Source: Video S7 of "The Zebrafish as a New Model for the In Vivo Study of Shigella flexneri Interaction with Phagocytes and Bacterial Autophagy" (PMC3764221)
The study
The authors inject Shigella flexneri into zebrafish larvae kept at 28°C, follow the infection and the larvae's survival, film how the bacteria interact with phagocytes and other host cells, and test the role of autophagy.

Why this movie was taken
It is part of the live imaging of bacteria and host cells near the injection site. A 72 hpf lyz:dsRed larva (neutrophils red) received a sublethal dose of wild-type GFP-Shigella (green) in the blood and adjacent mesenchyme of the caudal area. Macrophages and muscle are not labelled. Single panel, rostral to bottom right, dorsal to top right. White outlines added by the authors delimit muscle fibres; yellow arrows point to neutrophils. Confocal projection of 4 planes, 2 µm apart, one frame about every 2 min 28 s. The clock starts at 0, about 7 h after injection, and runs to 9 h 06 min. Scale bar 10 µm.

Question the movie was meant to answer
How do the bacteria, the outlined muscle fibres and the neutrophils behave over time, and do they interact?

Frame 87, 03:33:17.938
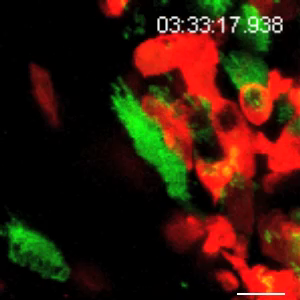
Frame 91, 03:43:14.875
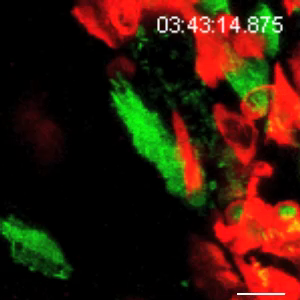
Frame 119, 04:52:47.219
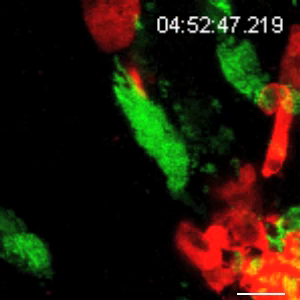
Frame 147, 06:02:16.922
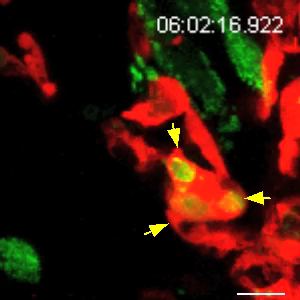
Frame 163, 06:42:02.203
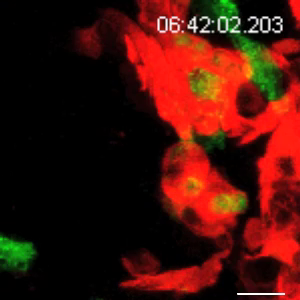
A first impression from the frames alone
The main fibre may fail at its rostral end before its ventral flank visibly breaks. Seen: from about 3:53 to 5:10 a faint tapered tail of GFP signal extends rostrally beyond the dense array, and the outline at 4:08 also runs past the dense rods. By 5:27 the tail is mostly gone, and dim, vacuolated dsRed cells lie at that end. Spreading and ventral projections follow only at 5:40 to 5:47. Inference: the rostral end may have detached, retracted or been opened first, so the apparently neutrophil-free rupture could be a late step of damage begun where neutrophils were waiting. Alternatively, the tail slipped out of plane. This bears directly on whether breakdown is autonomous or assisted by neutrophils.

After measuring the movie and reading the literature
Infected muscle fibre: tip not shown failing first
In the one bacteria-filled zebrafish muscle fibre that can be followed, the faint green tip at its head end dims but is visible again as the fibre breaks open halfway along its side, so the film does not show that the end failed first.

What cannot be tested comes first: there are no separate planes, no membrane or permeability marker, and only one rupturing fibre that can be measured. Where this fibre truly first opened is unknown. The narrower question is whether its rostral tail was lost before its side broke.

The tail exists: a dim strip about 6 µm long beyond the dense bacterial array, with neutrophils over or against its tip in many frames. It is not lost when stated. It stands above background along most of its path in 13 of 16 frames from 126 to 141, including the four before and during the visible break. Three frames, 134-136, are near background, which fits the original claim, though a red haze is present and boosted images keep a faint strip. Its level was 49-58 at 113-116, 13-17 at 119-124, 40 at 126, 17-19 at 134-136 and 30-34 at 139-141. It never regains its first level. A stub remains at 142-143.

The array offers a second test. A released rostral end should recoil. The caudal tip holds still and the rostral edge moves 2-3 px outward. Rostral texture holds better than mid-fibre texture, and the first projection appears mid-length on the ventral flank in frame 140, grows in 141 and becomes a gap in 142.

One later measurement complicates a simple side-first order. From frame 137, 5-7 min before the projection, the array widens in the middle and the rostral part, little caudally. The middle widens as early or earlier than the rostral part, so this does not place the start at the tip. The rostral onset depends on threshold, and lateral drift starts in the same frames. It does leave room for an unseen rostral opening.

Why the tail dims is inferred. Its level follows neighbouring bacteria across frames, but frame-to-frame changes do not, and two other fibres disagree, so a focus shift is not proved. It may even belong to another cell. No neutrophil is seen on the dense array until 142; unlabelled macrophages and cells out of plane cannot be ruled out. Whether the break was autonomous or assisted stays open.

Two other movies gave no test: S6 fibres do not rupture, and S4 ends early with no filled fibre seen.

The paper reports that this fibre bursts and is engulfed. Fig. 3E jumps from 5:00 to 5:52; Figs S2 and S3 show other experiments. Detachment of zebrafish fibre ends is known in uninfected muscle under contraction, but is not shown here.

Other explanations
1. Rostral detachment or retraction first (the finding). For: neutrophils at that end; the tail dims; the rostral part widens from 137. Against: the tail returns, the edge moves outward, texture holds, and the middle widens as early or earlier. About 0.04.

2. An invisible opening at the rostral tip where a neutrophil lies, without loss of the end. For: red at the tail tip; widening of the middle and rostral parts before the side opens, little caudally. Against: overlap in projection is not contact; swelling is not centred on the tip. Not excluded. About 0.1.

3. The tail is not part of this fibre: a neighbouring dim cell end or extracellular bacteria. For: far dimmer than the array and next to other rows of bacteria in 113-116. Against: it keeps a constant base at the array end. About 0.3; it would remove the finding.

4. The whole middle and rostral body swells, then bursts at mid-flank from an intrinsic cause. For: widening before the breach and no visible neutrophil at the breach in 140-141. Against: lateral drift of the array begins in the same frames, so refocusing may add to the widening; macrophages are unlabelled and out-of-plane neutrophils unseen. Open; about 0.5 as to the order, cause untested.

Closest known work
Nearest: PMC3764221 (opened, passages), the same fibre and burst followed by neutrophil engulfment; break site and rostral end not stated in the passages read. PMC5894947 (opened, passages): review repeating the neutrophil scavenger role. PMC5507465 (opened, passages): hindbrain Shigella-neutrophil work; no fibre rupture found. PMC4096842 (opened, passages): zebrafish fibres detach at the myotendinous junction under stimulated contraction, mostly without Tsp4b; end detachment is known there, but without infection. PMC12244714 (search result only, not opened): bacteria lyse endothelial cells in zebrafish. Left as new: only a description of one fibre (widening, then a visible mid-flank break), not a new finding about its end.

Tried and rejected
A caudal-first loss of order, suggested by correlation with frame 130 (0.32 caudal, 0.92 rostral, frame 140), was rejected: the array had drifted about 5 px dorsally, beyond that search range, and with a wider search the caudal segment matches at 0.96 to frame 139. In a check many 139-141 matches sit at the -5 px limit and are lower bounds, so the low caudal values at 140-141 (0.64, 0.46) are not interpretable; the mid-fibre values share this weakness, and the images of 140-142 carry the mid-flank claim. First end-position measures were disturbed by drawn outlines in 101 and 122. A whole-field focus shift was tested and not established. Widths were rechecked at three thresholds; the onset in the rostral part depends on threshold.

